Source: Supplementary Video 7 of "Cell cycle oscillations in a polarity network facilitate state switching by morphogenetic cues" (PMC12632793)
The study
The authors film PAR polarity proteins in early C. elegans germline blastomeres and use drugs, mutants, optogenetics and modelling to ask how the cell-cycle kinase CDK-1 relates to polarity. WEE-1 normally inhibits CDK-1, so blocking WEE-1 is expected to activate CDK-1 early.

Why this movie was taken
To test the inhibitor in P2, a blastomere that touches its sister cell EMS and receives a signal from it. Midsection confocal images of embryos expressing GFP::PAR-2(MT−), a microtubule-binding-defective mutant of the posterior PAR protein PAR-2, chosen because P2's polarity behaviour is easier to see with it. Greyscale; brighter means more GFP::PAR-2(MT−). Left: DMSO (control). Right: WEEi, the WEE-1 inhibitor PD0166825 (20 µM in the matching figure). The printed clock gives minutes after cytokinesis, from 0 to 12, over 13 frames. No scale bar is visible in the first and last frames; embryo orientation is not labelled.

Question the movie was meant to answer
Where is PAR-2(MT−) on the P2 membrane over time, and does this differ between control and WEE-1-inhibited embryos?

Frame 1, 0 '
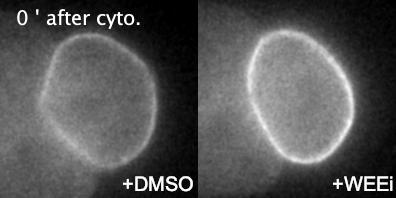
P2 is the germline blastomere of the four-cell embryo, newly separated from its sister EMS when P1 divided. It must rebuild polarity before dividing asymmetrically itself. In the one-cell embryo, PAR-2 holds a posterior cortical domain with PAR-1, while aPKC (PKC-3) with PAR-6 excludes it from the anterior by phosphorylation. In P2, earlier work shows that a MES-1/SRC-1 signal at the EMS contact directs PAR-2 toward that side, so that the germline daughter P3 forms next to EMS. WEE-1 normally restrains CDK-1, so the inhibitor asks whether the timing of CDK-1 activation affects this process. The MT− mutation removes PAR-2's microtubule binding, one route by which it can load onto membrane.

At the end of cytokinesis, P2 is not visibly polarised in either embryo: PAR-2(MT−) surrounds the whole cell, on both the faces toward the neighbouring cells and the free surface, with a cytoplasmic pool inside. The neighbours show only diffuse haze, consistent with PAR-2 being segregated into the germline at P1's division. The WEE-1-inhibited cell has a stronger, crisper rim than the control, but with one embryo each, this could reflect expression or focal plane as readily as CDK-1 activity.

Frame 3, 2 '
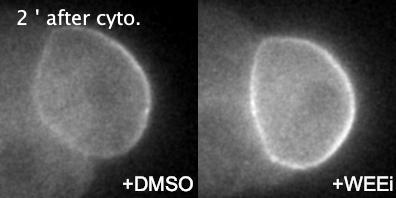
In the control, P2 loses PAR-2(MT−) from the membrane touching its neighbours while its outer free surface brightens, so the cell becomes weakly polarised away from the contacts. The contact faces, clear at 0', are faint by 1' and still faint at 2'. The free surface peaks at about 1' and is not uniform: the stretch beside one neighbour is already dimming. This outward bias is opposite to the EMS-directed pattern expected later. It resembles the posterior domain that P2 forms in other work when MES-1 is missing (PMC11030239), so it may be a default P1-like bias before the EMS cue acts, with aPKC perhaps displacing PAR-2 from the contacts. The contact lines are broad, however, so tilt probably adds to their dimming.

With WEE-1 inhibited, P2 keeps a nearly even PAR-2 rim: its contact stays about as bright as much of the free surface, and only the free cortex beside one neighbour thins. Premature CDK-1 activity might help retain PAR-2 at the contact, but the higher starting level could do the same.

Both cells flatten against their neighbours and round outward. A dim, PAR-2-poor zone sharpens inside each, already hinted at in the inhibited cell at 0', probably the re-forming nucleus excluding the protein as P2 enters interphase.

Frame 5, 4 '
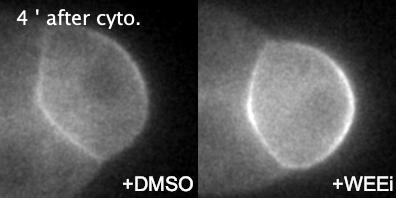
In the control, P2 begins to reverse its polarity: PAR-2(MT−) builds up on the neighbour contact while the free cortex loses it. Two contact faces meet at a corner, presumably against ABp and EMS. Both regain a thin PAR-2 line by 3', and one pulls ahead to become the brightest membrane by 4'. This bias fits the EMS-derived MES-1/SRC-1 cue, if that face is the EMS one. The free cortex clears from its ends inward, first beside the brightening face, which is almost bare by 3', leaving a shrinking outer patch. PAR-2 may detach there and rebind at the contact through the cytoplasm, although cortical flow could contribute. The outward bias at 2' was therefore transient, though a change in contact tilt may exaggerate the switch.

With WEE-1 inhibited, P2 also strengthens PAR-2 at its contact corner and thins it on the free cortex flanking the contacts, so the same reversal appears to start. But a strong outer domain remains, giving the cell two opposed PAR-2-rich regions. Early CDK-1 activity may hinder clearance from the free cortex; higher PAR-2 levels remain an alternative. Both nuclei still exclude PAR-2, so neither cell has visibly entered mitosis.

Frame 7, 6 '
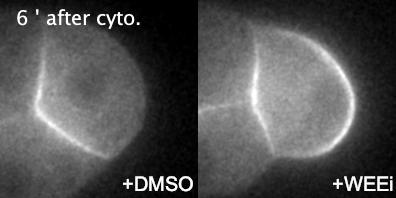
With DMSO, P2 completes its polarity reversal: PAR-2(MT−) nearly disappears from the free cortex by 5', then concentrates further at the neighbour contacts by 6'. The presumed EMS face and the corner are strongest, and the other face brightens near the corner and tapers away from it. This matches the V-shaped domain described for normal P2, which covers the EMS contact and part of the ABp contact (PMC11030239). Clearance before the peak fits PAR-2 detaching and rebinding at the contact, with aPKC probably keeping the free cortex clear. The nucleus shifts toward the contacts, perhaps as P2 orients for division.

With WEE-1 inhibited, P2 starts the same switch and then reverses course. At 5' its contact corner is very bright and its free-surface domain has dimmed and narrowed, so it can apparently read the contact cue and begin clearance. By 6' the free-surface domain brightens and widens again while the contact still holds PAR-2, with a PAR-2-poor stretch of cortex between them beside the presumed EMS. The nucleus moves outward, against the free surface, rather than toward the contacts. Early CDK-1 activity may stabilise the old domain before it is lost, although cytoplasmic PAR-2 also remains higher than in the control. The neighbours' shared border now carries signal too, probably some PAR-2 in EMS.

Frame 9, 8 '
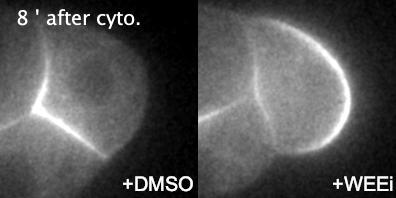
With DMSO, P2 consolidates its reversed polarity: PAR-2(MT−) keeps concentrating at the three-cell corner and along the presumed EMS face, while the free cortex stays nearly bare. The other contact face keeps a gradient fading away from the corner. P2's nucleus still excludes PAR-2, so the switch is established before visible nuclear-envelope permeabilisation.

With WEE-1 inhibited, P2 loses its contact domain instead. PAR-2 fades there through 7', first along the presumed EMS face, and is weak by 8', while the free-surface domain brightens and spreads along the cortex toward the presumed ABp side. The contact still appears as a thin, sharp line, so most of the loss is probably real rather than tilt. P2 can therefore begin loading PAR-2 at the contact but does not maintain it. The opposed domains probably compete for a shared pool, and the free-surface one wins. The PAR-2-poor nuclear zone weakens from 7' and is only faint at 8', suggesting early mitotic entry, as expected if CDK-1 is activated prematurely, though the nucleus may be leaving focus. Early CDK-1 activity may thus close the reversal window.

The neighbours' shared border brightens in both embryos, so that change is not inhibitor-specific.

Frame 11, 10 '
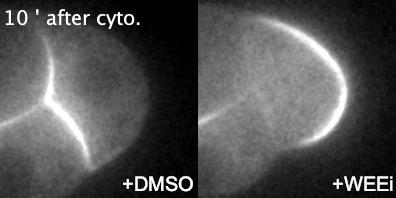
With WEE-1 inhibited, P2 settles into the opposite polarity to the control: PAR-2(MT−) is nearly gone from the neighbour contact by 9', leaving only a trace at 10', while the free-surface domain stays intense and keeps growing. It spreads along the cortex to near the presumed ABp contact, and its other end becomes a sharp edge, short of the EMS side, where the flank stays PAR-2-poor. aPKC may hold the contact side and this flank. The result resembles P2 in *mes-1* mutants, where PAR-2 leaves both contacts and forms a posterior domain (PMC11030239), so P2 ends as if the EMS cue had not been maintained. The P2 boundary is still reasonably sharp at 9' but blurs by 10', so tilt or focus may hide some remaining contact signal from then on. The last trace of nuclear exclusion goes by 9', which favours mitotic entry. If so, P2 probably entered mitosis before stabilising the EMS-directed domain.

With DMSO, P2 maintains PAR-2 at the corner and contacts, and its free cortex remains nearly bare. The presumed EMS face bows into P2, by about an eighth of its length at 10', probably through changing tension or EMS rounding before its own division, since P-lineage cells divide later than their somatic sisters (PMC7859328). P2's nucleus still excludes PAR-2, so it has not visibly entered mitosis although its reversed polarity is established.

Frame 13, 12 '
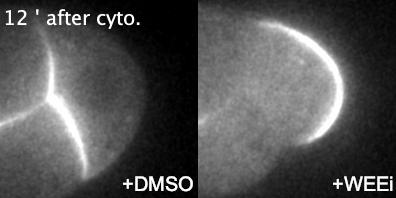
With DMSO, P2 maintains its reversed polarity and probably strengthens it: PAR-2(MT−) forms a slightly thicker band along the presumed EMS face and up to the corner, the other face still fades away from the corner, and the free cortex stays almost bare. The band is close to the brightest level the movie can show, so further loading is hard to judge there, but P2's cytoplasm continues to dim, consistent with PAR-2 moving onto the membrane, though bleaching could add. P2's nucleus still excludes PAR-2 at 12', so it has not visibly entered mitosis. A sustained EMS cue, with aPKC keeping the free cortex clear, probably explains this stability.

With WEE-1 inhibited, P2 keeps its intense free-surface cap, whose margins barely move, so the opposite polarity now looks stable. No nuclear zone returns, consistent with mitosis, though no furrow is visible. The contact shows no distinct PAR-2 line, but the boundary between P2 and its neighbours has itself become too diffuse to locate, and the neighbours' shared border fades from its P2 end. Tilt or focus drift therefore limits what these last frames say about the contact; the loss itself was seen by 9', while the boundary was sharper. The pair fits premature CDK-1 activity blocking a lasting reversal, but one embryo each and unequal PAR-2 levels leave this suggestive.

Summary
P2 rebuilds polarity after separating from EMS by choosing where PAR-2 occupies its membrane. In other work, PAR-2 and aPKC exclude each other, and MES-1/SRC-1 signalling directs PAR-2 to the EMS contact and part of the ABp contact (PMC11030239). In both embryos, P2 starts at 0' with PAR-2(MT−) around its whole membrane.

With DMSO, P2 briefly favours its free surface at 1–2', then reverses. Both contact faces regain PAR-2 by 3', the presumed EMS face leads by 4', and the free cortex, clearing from its ends inward, is nearly bare by 5–6'. The contact domain is very bright from 7' and persists to 12'. P2's nucleus still excludes PAR-2 at 12'.

With WEE-1 inhibited, P2 starts the same switch: its contact corner brightens and its free-surface domain narrows up to 5'. From 6' the free-surface domain rebounds and spreads, while the contact fades from 7' and is nearly gone by 9'. An intense free-surface cap remains to 12'. Nuclear exclusion weakens from 7' and is lost by 9', suggesting early mitotic entry. Premature CDK-1 activity probably ends the time available for reversal, though CDK-1 is not measured here.

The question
In the control, P2 moves PAR-2(MT−) from its entire membrane to the neighbour contacts, nearly clearing the free cortex (4', 6', 12'). With WEE-1 inhibited, P2 loads the contact only temporarily and ends with PAR-2 on the free surface (5', 6', 8', 9', 12'). The movie therefore shows clearly that these two embryos differ, and 5' against 9' shows it best. It answers the general question only partly: there is one embryo per condition, and the inhibited cell starts brighter. The contact loss up to 9' is seen while P2's boundary is still fairly sharp, but from 10' the boundary blurs, so late contact signal is uncertain. EMS is inferred from arrangement, and an inhibitor alone cannot establish that CDK-1 is responsible.

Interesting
1. WEE-1-inhibited P2 begins clearing its free surface until 5', then rebuilds that domain from 6' while its contact domain collapses. The two domains may compete for a limited pool, with cell-cycle state biasing the winner. The authors' model video with constant feedback points the same way: a cell starting PAR-2-high everywhere is not brought to the correct polarity by the cue. Moderate confidence in the sequence, low in the mechanism. Photobleaching, PAR-2 dosage changes and aPKC imaging could test it, with a nuclear-envelope marker to time mitosis and volumes to exclude tilt.

2. Control P2 favours its free surface at 1–2' before reversing, and inhibited P2 ends there. This resembles the posterior domain P2 forms in most *mes-1* mutants (PMC11030239), so the free surface may be P2's default, overwritten by the EMS cue. Low to moderate confidence, since the early contact may be tilted. Imaging *mes-1* mutants from cytokinesis onward, with and without the inhibitor, would show whether the early bias is the same domain and whether the inhibitor blocks the cue or shortens its time to act.

3. The neighbours' shared border gains PAR-2(MT−) clearly by 6–7' in both embryos, persisting in the control but fading by 12' with the inhibitor. In other work, PAR-2 becomes enriched where blastomeres touch at about this stage (PMC5062000), so EMS or ABp may be polarising inherited PAR-2. Confident of the signal, unsure which membrane carries it. Mosaic labelling or cell-specific PAR-2 degradation would identify the source.

